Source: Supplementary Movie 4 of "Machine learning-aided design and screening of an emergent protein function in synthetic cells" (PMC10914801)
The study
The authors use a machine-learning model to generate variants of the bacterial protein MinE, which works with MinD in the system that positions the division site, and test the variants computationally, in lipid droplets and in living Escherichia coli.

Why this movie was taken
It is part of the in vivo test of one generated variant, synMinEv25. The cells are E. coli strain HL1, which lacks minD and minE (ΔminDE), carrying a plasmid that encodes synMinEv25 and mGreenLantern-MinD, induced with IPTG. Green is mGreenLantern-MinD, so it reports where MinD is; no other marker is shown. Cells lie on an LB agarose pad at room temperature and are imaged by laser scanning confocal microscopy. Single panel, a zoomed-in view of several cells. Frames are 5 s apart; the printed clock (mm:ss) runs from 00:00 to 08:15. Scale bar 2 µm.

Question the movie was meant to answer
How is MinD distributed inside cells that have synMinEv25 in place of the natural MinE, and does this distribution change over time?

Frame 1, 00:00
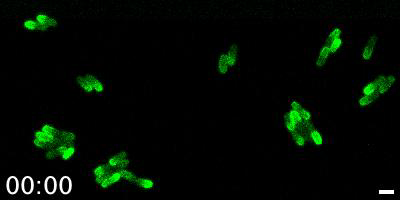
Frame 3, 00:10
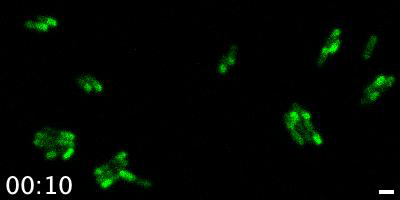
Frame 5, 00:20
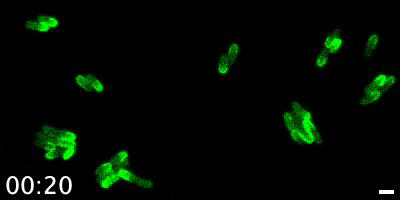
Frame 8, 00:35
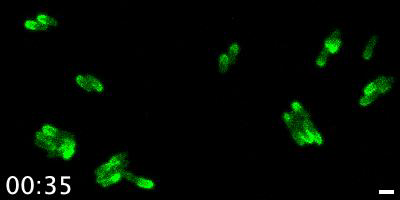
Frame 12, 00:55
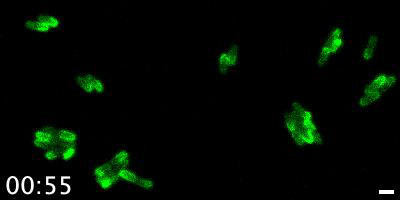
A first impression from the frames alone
One cell holds MinD at one pole for minutes, then jumps within 5–10 s, while its touching partner cycles every ~40 s. Seen: the lower cap persists from 00:00 to 04:00, MinD is at the upper end by 04:10 and stays there to about 06:55, and it is back at the lower end at 07:00 and held to 08:15. The touching, slightly shorter partner keeps a regular ~40 s beat. Known: natural Min proteins can switch poles stochastically in short or overexpressing cells (PMC3854456). Inference: this cell may sit near a boundary between bistable switching and oscillation set by its MinD:synMinEv25 ratio. Length alone does not explain it, because the shorter cell is the regular one. If so, expression noise puts two behaviours side by side under one generated MinE.

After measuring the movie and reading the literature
A cell's division-site protein stalls, then flips ends
In one bacterium the protein MinD sat at one end for minutes and then jumped to the other end within seconds, while the cell touching it cycled every 42 seconds; three cells of another movie and one control cell with natural MinE do the same, so this looks like already known random switching rather than a trait of the designed protein.

What cannot be tested comes first: MinE is not imaged, there is no membrane stain, and two jumps in one cell cannot by themselves separate random switching from slow regular switching.

What is seen is clear. MinD normally sweeps between the poles of E. coli in under a minute. One cell in this movie keeps MinD at its lower end from the start to about 04:05, at its upper end from 04:10 to 06:55, and at the lower end again from 07:00 on. The jumps take about 5-15 s. Its touching neighbour reverses 23 times with a 42 s period, and five other separable cells reverse 17-24 times with no dwell above 45 s. Near-zero correlation with the neighbour, small drift, negligible saturation and no repeated frames exclude the simple artefacts.

It repeats. In Movie 3, with the same variant, 3 of 96 polarised cells hold and jump, in isolated cells with unequal dwells; one later cycles regularly. In Movie 7, with wild-type MinE, 1 of 54 holds for 240 s. In Movie 5 (v5) I saw none in five readable cells over 5 min. The behaviour is therefore not peculiar to the generated protein, and these counts cannot say whether v25 makes it more common.

The best reading, about 80%, is stochastic switching between two mirror polar states. PMC3854456 describes this for short cells with slightly over-expressed Min proteins, and PMC11613459 summarises the 2010 experiments with a very similar plasmid system. The originals could not be opened.

The proposed cause, the MinD:MinE ratio, is unsupported rather than refuted. Dwell variability rises in shorter Movie 3 cells (-0.37), but not in Movie 7 (p = 0.42). The three Movie 3 holders are bright (p = 0.03), yet 16 other cells are as bright and cycle, 20 other cells are under 2.7 um and are not holders, and two regular cells in Movie 4 outshine the held one. Neither length nor MinD level predicts which cell holds.

The source paper does not report it. It states about 100% waves, fits sine functions, and shows regular examples in Fig. 3 and Supplementary Fig. 9 and periods below 100 s in Fig. 4 and Supplementary Fig. 11.

In sum: real, repeated, seen with the natural protein too, and known in kind. What remains new is small: four v25 cells show that a generated MinE permits this behaviour. Hour-long recordings with MinE labelled would test the cause.

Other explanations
1) Overlapping cells mimicking a held cap: about 2%. Both poles exchange stepwise, near-zero correlation with the partner, and isolated cells in Movie 3 do the same.
2) Slow regular oscillation: about 10%. Not excluded for this cell alone; the Movie 3 cells with unequal dwells speak against it as a general account.
3) Sick or photodamaged cell: about 8%. The hold is there from frame 1, and (181,145) became more regular during imaging; damage before imaging is not excluded.
4) Defect specific to synMinEv25: not supported as sole cause, 1 of 54 wild-type cells does it. Frequency difference (3/96 against 1/54, movies of different length) cannot be judged.
5) Per-cell MinD:MinE ratio (the first reader's cause): untested. Both genes are on one plasmid; total dose, length and chance are equally open, and MinD brightness alone does not predict holding.

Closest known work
Nearest opened: PMC3854456. Same: stochastic switching between cell halves in short cells with slightly over-expressed Min proteins, jumps much briefer than dwells, a 2.1 um living cell shown, broad residence times. Differs: natural MinE.
PMC11613459 (opened). Same: summarises Fischer-Friedrich et al. 2010, switching below 2.7 um, gfp-minD and minE on a lac plasmid. Differs: natural MinE, secondhand; our held cell is longer.
PMC2851992 (Fischer-Friedrich 2010) and PMC3090749 (Sliusarenko 2011): tried, not in the open collection; known here only through the papers above.
PMC1484588 (opened by keyword): noise and bistability in spherical and PE-deficient cells. PMC12263437 (opened by keyword): in vivo MinD/MinE phase diagram; polar hold-and-jump not found in the passages read.
Left as new: only that a generated MinE (48.9% identical to wild type, Fig. 4e) also permits this, in 4 cells (1 in Movie 4, 3 in Movie 3).

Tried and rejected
- First crop missed the pair because of display scaling; corrected in a check.
- Movie 4 as a crop of Movie 3: template match only 0.45, treated as a different field.
- Crosstalk, drift, saturation, repeated frames: rejected.
- Automatic holds of 100 s or more were 6 of 96 in Movie 3. Three were dropped: (508,247) is a small object at the image edge with no pole exchange in its kymograph; (506,31) loses contrast late and is near the edge; (173,496), 5.2 um, is a long cell whose pattern changes from two to more zones.
- (456,453) in Movie 7 is polar and static throughout, with no jump; not counted.
- Brightness as the cause: nominal p = 0.03 on 3 cells, no multiple-test correction, 16 equally bright non-holders, brighter regular cells in Movie 4. Withdrawn as a claim.
- Length as the cause: not significant for holders (p = 0.14; Movie 7 p = 1.0).
- Movie 5 lines (362,110) and (372,150) are contaminated by or low in contrast next to touching cells; not used.

